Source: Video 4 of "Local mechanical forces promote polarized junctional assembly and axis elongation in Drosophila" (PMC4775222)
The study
The authors film the germband, an epithelial monolayer, in living Drosophila embryos during axis elongation, when cells exchange neighbours through points where four or more cells meet (multicellular vertices). They use drugs and a UV laser to test what mechanical force does in this process.

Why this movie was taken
It compares two conditions side by side. Left ("control"): sham irradiation, with the UV laser fully attenuated. Right ("+ AP tension"): the cells anterior and posterior to a vertex are wounded with the UV laser, a method designed to add local tension along the anterior-posterior (AP) axis. E-cadherin:GFP (green) shows cell outlines; myosin:mCherry (magenta) shows myosin. White arrows mark the vertex to follow. Anterior is left, dorsal up. Spinning disk confocal stacks. The printed clock is min:s, from -00:06 to 13:04; the caption says one stack every 3 s, which does not match 80 frames over that span, so frame spacing is uncertain. No scale bar is given.

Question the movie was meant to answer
Does added AP tension change what happens at a multicellular vertex and the cell contacts there, compared with the control?

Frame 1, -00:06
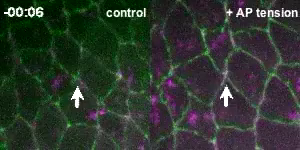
The germband is a single-layered epithelium that lengthens along the AP axis as its cells swap neighbours. E-cadherin holds the cells together at apical junctions, and myosin II pulls on the actin attached to them. In work on this tissue, myosin is enriched on contacts between anterior and posterior neighbours. Those contacts shrink until four or more cells meet at one vertex, which then resolves as a new contact growing along the AP axis and separating the former neighbours. Myosin drives the shrinkage, but what drives the resolution is less obvious. Pulling from the cells in front of and behind the vertex is one candidate, and wounding those cells is meant to increase that pull.

Before irradiation, both marked sites appear to be at or near the end of contact shrinkage. In the +AP tension embryo, a dorsal and a ventral cell taper toward each other between an anterior and a posterior cell. E-cadherin and myosin overlap at their meeting point, a short DV-oriented stub that is probably the last remnant of the old contact. Several nearby cells also carry myosin patches over their apical surface, so the contractile machinery is active. The control vertex is similarly compact, but its weaker junctional signal makes its exact cell contacts less certain. No new AP-oriented contact is evident in either embryo.

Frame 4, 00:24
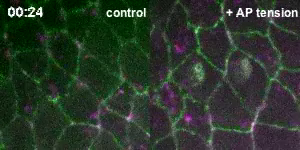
The UV laser has now wounded the cells anterior and posterior to the +AP tension vertex, but the vertex has not yet resolved. Between 00:04 and 00:14 a diffuse patch appears in the middle of each cell, in both channels and away from the junctions. This is more likely autofluorescence from laser damage than recruited E-cadherin or myosin. Both cells keep their outlines, and neither has clearly shrunk or built a myosin ring. In other epithelia, wounded cells can contract over the following minutes, so the added pull is probably only beginning.

The dorsal cell loses its apical myosin patch and widens slightly, as expected when a contractile pulse ends, although relief from its injured neighbours could contribute. The dorsal and ventral cells still nearly meet, with no distinct AP-oriented contact. The ventral cell's upper contacts have dimmed, perhaps from damage or a focus shift.

The sham-irradiated control shows no wound marks and only fluctuating myosin; its vertex has not clearly resolved either.

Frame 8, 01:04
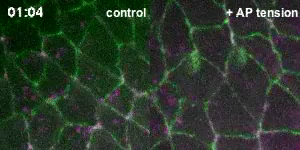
The vertex in the +AP tension embryo has not resolved, so about a minute after wounding any extra pull has not yet joined the dorsal and ventral cells along an AP-oriented contact. The four outlines meet in a tight X whose trunk appears to be a short DV-oriented remnant of the contact between the wounded cells, so contact shrinkage is probably not quite complete. The wounded cells have not contracted: the posterior cell keeps its width, the anterior one is if anything slightly wider, and neither has gathered a myosin ring. They may first have slackened, with contraction still to come.

The damage patches slide dorsally inside both cells and lose mCherry-channel signal, which fits drifting damaged cytoplasm better than myosin recruitment. Contacts around the vertex become thin and faint, while the ventral cell lengthens along DV. Stretching could dilute junctional E-cadherin, but bleaching or focus could also dim it. In an unwounded neighbour anterior and dorsal to the vertex, the apical myosin patch disperses, probably as a contractile pulse ends.

The control's myosin patches keep fluctuating, with no clear vertex resolution.

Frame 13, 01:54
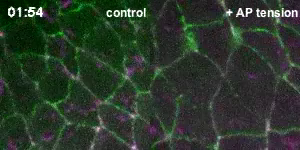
The wounded cells are spreading rather than contracting, so the pull this experiment is meant to add is not yet visible. From the anterior cell's front edge to the vertex, and from the vertex to the posterior cell's rear edge, the distances grow, and both cells' dorsal margins bow outward. Wounding has probably weakened their apical actomyosin, letting intact neighbours or internal pressure stretch them, which supports the earlier idea of initial slackening. The damaged material keeps drifting until it sits at the dorsal tips.

The posterior cell does gather a small myosin spot that persists from 01:14 and becomes more compact. It may mark returning contractility, but there is still no ring. The DV-oriented remnant between the wounded cells appears to close to nearly a point by 01:54, without a new AP contact, and the ventral–posterior contact fades further, through stretching, bleaching or focus.

In the control, the marked vertex broadens from about 01:24 into a very short AP-oriented bar of E-cadherin between its dorsal and ventral cells. This is probably the start of resolution without any added pull, although the bar is close to the smallest length that can be resolved. Nearby apical myosin patches build and fade, consistent with normal pulsing.

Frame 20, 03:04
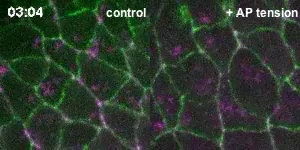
The +AP tension vertex is now resolving. The facing edges of the wounded anterior and posterior cells begin to part at about 02:14, and the gap widens gradually to 03:04. The dorsal and ventral cells now face each other across it, probably along a new AP-oriented contact, although E-cadherin bridges it only faintly and intermittently.

The posterior cell rounds up as the edges part, and the anterior cell shortens along AP from about 02:44, so the expected contraction is probably starting and drawing their facing edges apart. Diffuse apical myosin appears in both, while the posterior cell's earlier compact spot did not last. Myosin patches also form in the dorsal and ventral cells, so their own contraction could contribute.

The damaged material now lies beyond the wounded cells' apical outlines, so it may sit at another depth rather than in their dorsal tips.

In the control, the short AP-oriented contact between the marked dorsal and ventral cells persists at about the same length. This vertex therefore appears to have begun resolving before the wounded one, but its contact is not growing. Myosin also builds along a nearby DV-oriented contact that does not clearly shorten.

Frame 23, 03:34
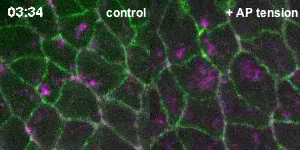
Both wounded cells are now building strong medial apical myosin, the first clear sign that their contractile machinery has recovered enough to pull. Myosin rises steadily, filling much of the anterior cell as a patchy meshwork and gathering into a compact mass in the posterior cell. No ring lines either cell's edge. The anterior cell's front edge moves toward the vertex and both cells' dorsal margins draw in, so contraction is probably under way.

The resolving vertex stays open but makes little net progress: the wounded cells' facing edges remain apart at about the same distance. A small myosin spot appears at the ventral cell's tip, still without a distinct E-cadherin line across the gap. Myosin in the dorsal cell also shifts toward its anterior side, where E-cadherin brightens, perhaps as that contact is compressed by local contraction.

In the control, myosin gathers at the marked vertex itself, along the borders that meet there and in the posterior cell beside it. The short contact between the dorsal and ventral cells does not lengthen and may shorten slightly, so this myosin could be holding it small. The myosin noted on a DV-oriented contact fades without clearly shortening it.

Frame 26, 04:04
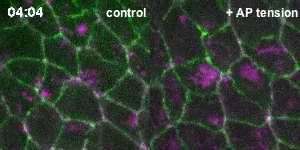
The +AP tension vertex now appears to be consolidating into a new junction. At 04:04 E-cadherin signal bridges much of the short gap between the wounded cells, where the dorsal and ventral cells meet, the clearest sign so far of an AP-oriented contact. It is still very short: the wounded cells' facing edges drift slightly closer at 03:44, then separate again, with little net gain. Myosin persists in the ventral cell's tip beside it, while the dorsal cell's anterior patch fades.

Medial myosin in both wounded cells keeps strengthening and becomes denser, in the anterior cell close to the vertex. Their outer AP margins move modestly inward, consistent with a growing pull, though contact growth does not yet match it. A neighbour dorsal and posterior to the wounded posterior cell assembles an AP-oriented myosin band, perhaps in response to stretch, or just as part of its own pulsing.

In the control, two distinct E-cadherin-rich corners now bound the short contact between the dorsal and ventral cells, so this vertex has also resolved, although the contact is still very short. Medial myosin broadens in the posterior cell beside it and gathers in another cell.

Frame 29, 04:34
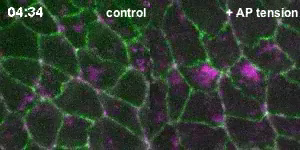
Both wounded cells are now contracting under dense medial myosin, but the new contact between the dorsal and ventral cells does not lengthen. Myosin concentrates at the vertex-facing side of the anterior cell and the dorsal-posterior side of the posterior cell, still without a ring. Their outer AP margins move inward while the facing edges stay about as far apart. The added pull is therefore shortening the wounded cells and drawing in their outer neighbours. The anterior neighbour shows this: its shared border shifts toward the vertex and becomes angular.

E-cadherin persists across the short gap, strengthening the case for a real junction. Myosin in the ventral cell's tip fades by 04:24, possibly removing local contraction that opposed growth, though lengthening has yet to follow. The dorsal-posterior neighbour's myosin band breaks up, favouring a passing pulse over a lasting stretch response.

In the control, the new contact between the dorsal and ventral cells lengthens very slightly, so the two embryos' contacts are similarly short at this point. Medial myosin persists in the posterior cell beside it and comes and goes in other cells.

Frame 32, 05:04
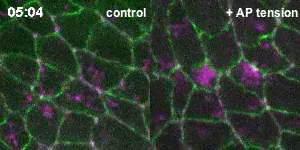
The contact between the dorsal and ventral cells may be starting to lengthen as the wounded cells keep contracting. The wounded cells' facing edges move slightly apart in small, same-direction steps, although the total gain is still modest. E-cadherin across the gap grows fainter by 05:04; existing junctional material may be spread over a longer contact, but bleaching or focus could also explain this.

In the anterior cell, myosin loses its bias toward the vertex and fills most of a smaller apex. In the posterior cell it spreads ventrally, while E-cadherin and myosin brighten together at the dorsal-posterior border, perhaps because the contracting network is tethered there. Neither cell has a ring.

The ventral cell shortens along DV as its far border moves dorsally, while the dorsal cells barely shift. The wounded cells' contraction probably draws in ventral tissue, although wider tissue movement could contribute.

In the control, the new contact lengthens slightly to about the same length as the wounded embryo's. Meanwhile the ventral cell that shares it gathers scattered myosin foci, then one compact spot away from the contact, as in a normal pulse.

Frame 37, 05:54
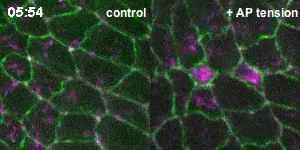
The contact between the dorsal and ventral cells is now clearly growing along AP as the wounded cells shrink on either side. The wounded cells' facing edges separate steadily from about 05:14, and the contact roughly doubles in length by 05:54. The ventral cell's pointed tip flattens into a broad dorsal edge, strengthening the case for real junction growth. E-cadherin along this contact is very faint, perhaps because delivery lags behind lengthening, though bleaching or focus could contribute.

Myosin condenses in the smaller anterior apex. In the posterior cell it shifts away from the vertex toward the posterior-ventral side, leaving a tapered, myosin-poor front that is probably being drawn back.

The wounded cells may not act alone: the intact cell ventral to the anterior one builds medial myosin and shortens along DV, while the ventral cell loses its posterior myosin patch and may yield more easily.

In the control, the new contact also lengthens, by a little under half, so growth does not require wounding but is slower here. The ventral cell's compact spot disperses, the posterior cell's medial myosin fades, and myosin lingers at a vertex dorsal to the contact.

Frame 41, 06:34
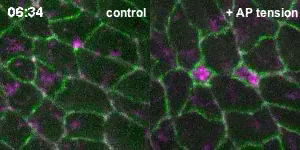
The dorsal–ventral contact keeps lengthening, more slowly than in the previous burst. Both wounded cells stay small, with dense medial myosin and no ring, and both their facing edges draw back slightly. E-cadherin is strong around the shrunken anterior apex but remains faint along the new contact, probably because contraction crowds junctions around the first while stretch dilutes the second.

In the posterior cell, myosin reaches back into the front and breaks into two foci, so its pull may be less one-sided. The intact cell ventral to the anterior one loses its medial myosin without the contact closing, which makes its pulse unlikely to be needed to hold the contact open. Its anterior neighbour widens steadily along AP as its myosin fades, probably relaxing.

In the control, the new contact lengthens by roughly a further quarter and nearly approaches the wounded embryo's. The small anterior cell beside it builds a medial myosin patch, which could add an ordinary AP pull, while myosin also condenses at the more dorsal vertex.

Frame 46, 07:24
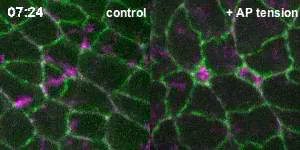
The new dorsal-ventral contact lengthens by about a further fifth as the anterior wounded cell keeps contracting. Most of the gain comes from the anterior side, where the apex shrinks further and its edge withdraws, with a smaller shift of the posterior cell's front. Medial myosin stays dense in the anterior apex but weakens in the posterior one, where it remains as two foci. Growth therefore continues as one puller weakens. Myosin returns faintly in the dorsal cell and more clearly in the intact cell anterior-ventral to the anterior wounded cell, as in ordinary pulses.

In the control, the new contact stops lengthening. The small anterior cell narrows along AP as its medial myosin condenses; its anterior border moves posteriorly while its anterior neighbour widens. Myosin also gathers in the dorsal cell's ventral tip, directly against the new contact, where it could oppose growth and offset the anterior cell's pull. The dorsal cell's DV-oriented anterior contact shortens by about a quarter, mostly after 07:04, which is contact shrinkage, the stage before a vertex resolves.

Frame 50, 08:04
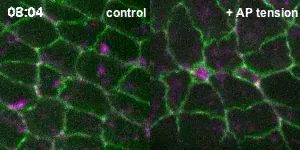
The new dorsal-ventral contact holds its length without clear further growth. The posterior wounded cell's myosin dims and its two foci become less distinct, more than the general fading of mCherry would explain, while the anterior one keeps a dense medial mass. Both apices stay small and the contact does not close, so weakening of one puller is tolerated. By 07:54 a faint myosin spot appears in the ventral cell beside the contact and strengthens slightly by 08:04; it could oppose further growth, but the contact has not shortened. The dorsal cell's patch disperses, as does that in the intact anterior-ventral cell, consistent with ending pulses.

In the control, myosin clears from the dorsal cell's tip, and the new contact begins to lengthen slightly again, as if a local brake were released. The dorsal cell's DV-oriented anterior contact stops shortening. The small anterior cell's medial myosin shrinks toward its border with the ventral cell, which becomes kinked with bright E-cadherin, probably slack or locally crumpled. Posterior and dorsal to it, one cell condenses a compact spot and its ventral neighbour gains a weaker one.

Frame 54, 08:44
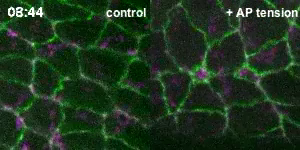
The dorsal-ventral contact keeps its length, strengthening the case for a stable junction, although E-cadherin along it stays faint. In the anterior wounded cell, medial myosin thins about in step with mCherry across the field, so bleaching may account for it; in the posterior cell, the remaining myosin gathers mainly toward the vertex-facing front. Both apices stay small. The faint myosin in the ventral cell spreads into a DV streak away from the contact, making sustained opposition to growth less likely.

The dorsal borders of the dorsal cell and its posterior neighbour straighten and both cells expand slightly, probably as slack membrane is pulled taut. That neighbour then gains diffuse medial myosin, perhaps beginning a pulse.

In the control, the new contact lengthens by about a quarter once the dorsal cell's tip is clear of myosin, although E-cadherin along its posterior part is very faint. The small anterior cell's myosin disperses and its narrowing stops. Its border with the ventral cell begins to straighten but remains irregular, consistent with slack left by contraction. The two compact spots farther posterior and the anterior-ventral cell's crescent also fade, while new myosin gathers ventrally.

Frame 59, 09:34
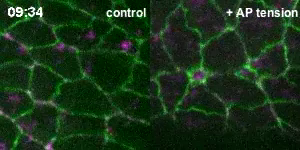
The dorsal-ventral contact stays open and gains a little length as both wounded cells' facing edges draw back slightly. The dorsal cell loses its remaining myosin and widens slightly along AP, and the ventral cell's streak fades too. Their relaxation probably lets the contact stretch under modest pull. The anterior wounded cell keeps a dense medial mass while the posterior one's myosin weakens, yet both apices remain small. The dorsal cell's posterior neighbour concentrates myosin beside the posterior wounded cell and shortens slightly along AP, which supports the earlier idea of a beginning pulse and may add a local pull.

In the control, the new contact holds at its longest so far, close to the length of the wounded embryo's, and E-cadherin now traces all of it. This confirms that the sham vertex resolved into an AP-oriented junction. The small anterior cell relaxes: its kinked border with the ventral cell straightens, supporting slack over breakage. In the dorsal cell, myosin condenses near its far dorsal border, away from the new contact, and its shortened anterior contact does not shrink further. A more posterior cell condenses a bright medial spot.

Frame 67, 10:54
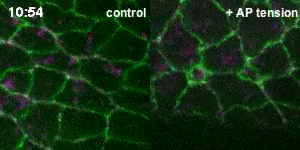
The new dorsal-ventral contact keeps its length or gains slightly as its surroundings become contractile again. From 10:04 the dorsal cell rebuilds medial myosin and narrows slightly, while its anterior neighbour gathers myosin beside the DV-oriented border they share, which shortens. The new contact does not close, even though myosin in the anterior wounded cell weakens and its apex opens slightly. A stable junction therefore looks more likely than one held open only by strong pull. E-cadherin along it is somewhat easier to see, perhaps as delivery catches up after growth slows, though focus could contribute. The dorsal cell's posterior neighbour loses its myosin and rounds out, ending its pulse.

In the control, the new contact shortens by more than a third, so here resolution partly reverses. The dorsal cell flattens along DV and gathers myosin at its posterior side and in its ventral tip, directly over the contact, by 10:24; this contraction could be drawing the contact's ends together. An AP-elongated myosin patch then forms farther forward in the dorsal cell. Its posterior DV-oriented contact shortens too, but less.

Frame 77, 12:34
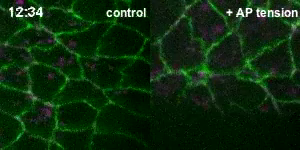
The dorsal-ventral contact holds its length while the cells beside it partly relax, which strengthens the case that it is a stable junction. The posterior wounded cell's medial myosin fades, whereas the anterior one keeps a small medial focus although mCherry dims across the field. The anterior apex nevertheless flattens and spreads along AP, so its contraction is releasing, yet its edge facing the contact barely moves. E-cadherin now traces the contact more evenly. Myosin also disperses from the dorsal cell without the contact lengthening, so relaxation alone does not extend it when the pull is weak. The anterior-dorsal neighbour's patch spreads by 11:44 and then fades, as in an ordinary pulse.

In the control, the shortened contact recovers part of its length. The ventral cell first builds a compact myosin patch against the contact's posterior end, which moves away ventrally and fades after about 11:44, and the contact lengthens mainly afterward. The dorsal cell also loses its myosin and regains DV height, and its posterior DV-oriented contact recovers slightly. The small anterior cell pulses briefly, then widens. Myosin then gathers in its ventral neighbour, which narrows modestly along AP by 12:34.

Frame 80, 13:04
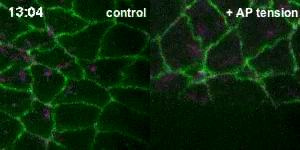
The contact between the dorsal and ventral cells ends the movie intact but slightly shorter, and it looks straighter. The loss comes mainly from the anterior wounded cell, whose edge moves back toward the posterior cell as its apex keeps spreading, while a compact myosin spot remains close to the contact. The posterior wounded apex stays small with little myosin. The anterior-dorsal neighbour gathers myosin beside its posterior border, probably starting another pulse. The ventral cell's far border fades, more likely from focus or tissue curvature than junction loss.

In the control, the new contact lengthens again and ends close to its earlier maximum. The small anterior cell's myosin condenses dorsally. Myosin in the dorsal cell forms an oblique streak over at most faint E-cadherin; the streak does not replace the dorsal–ventral contact.

In this pair, both vertices resolved into an AP-oriented contact. The wounded embryo's opened later but then grew faster, became longer and gave up less of its length, while the sham contact grew in steps and partly reversed. That supports AP pull promoting contact growth and persistence rather than being required for resolution, although one example each cannot establish it.

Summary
The germband epithelium elongates as cells exchange neighbours: myosin-driven shrinkage of contacts brings four or more cells to a vertex, which then resolves into a new AP-oriented contact. Before irradiation, dorsal and ventral cells nearly met between an anterior and a posterior cell in both embryos. Wounding those AP cells (00:04-00:14) first let them spread, probably by weakening their apical actomyosin (01:54). Their facing edges began to part at about 02:14, around when the cells started to round up and shorten. Dense medial myosin followed from 03:34, and both apices shrank. E-cadherin bridged the short dorsal-ventral contact by 04:04; the contact grew fastest from about 05:14 to 05:54, then more slowly to about 10:54, and shortened slightly at the end. The sham vertex also resolved: a very short AP-oriented contact appeared at about 01:24-01:54, stayed small until about 04:30, and grew in steps to a maximum near 09:30. It lost more than a third of its length by 10:54 and had recovered most of it by 13:04.

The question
Partly. Added AP tension was not needed for resolution, because both marked vertices formed a dorsal-ventral contact, and the control's opened first (01:54, against 03:04 in the wounded embryo). The difference lies in growth. From a similar short length at 05:04, the wounded embryo's contact roughly doubled by 05:54, while the control's gained less than half. The control's greatest length was about two-thirds to four-fifths of the wounded contact's, if both panels share one scale. The wounded contact kept nearly all its length until the last half minute, while the control's fell to less than half of it at 10:54. This supports AP tension promoting faster growth and persistence of the new contact. However, tension was not measured, each condition has one embryo, and the first parting preceded strong medial myosin in the wounded cells, so ordinary resolution probably contributed.

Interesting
1. The wounded cells spread before building dense medial myosin, without a visible ring. Damage may release the cortex, then trigger its rebuilding, perhaps through calcium: in other Drosophila embryonic cells, a calcium burst causes Rho-kinase-dependent medial myosin accumulation and contraction within a minute (PMC6893293). The sequence is fairly certain; the cause is speculative. Calcium and Rho sensors, with Rho-kinase inhibition after wounding, could test it.

2. The wounded contact kept growing slowly after the posterior cell's myosin had declined. New E-cadherin and actin might lock in each gain, like a ratchet. Persistence is clear and the mechanism uncertain; mCherry faded across the field, so late myosin levels are hard to judge and residual pull remains possible. Late laser cuts of the wounded cells' medial network, plus E-cadherin photobleaching recovery, could separate these explanations.

3. The control contact stalled when myosin gathered in the dorsal cell's tip against it (07:24), grew when that myosin cleared (08:44), and shortened when it returned (10:54). Medial myosin in the cells that share a new contact may oppose growth, while pulses in their AP neighbours favour it. The timing is moderately certain, the cause uncertain. Activating or cutting medial myosin in one cell at a time, while measuring many new contacts, would test it.

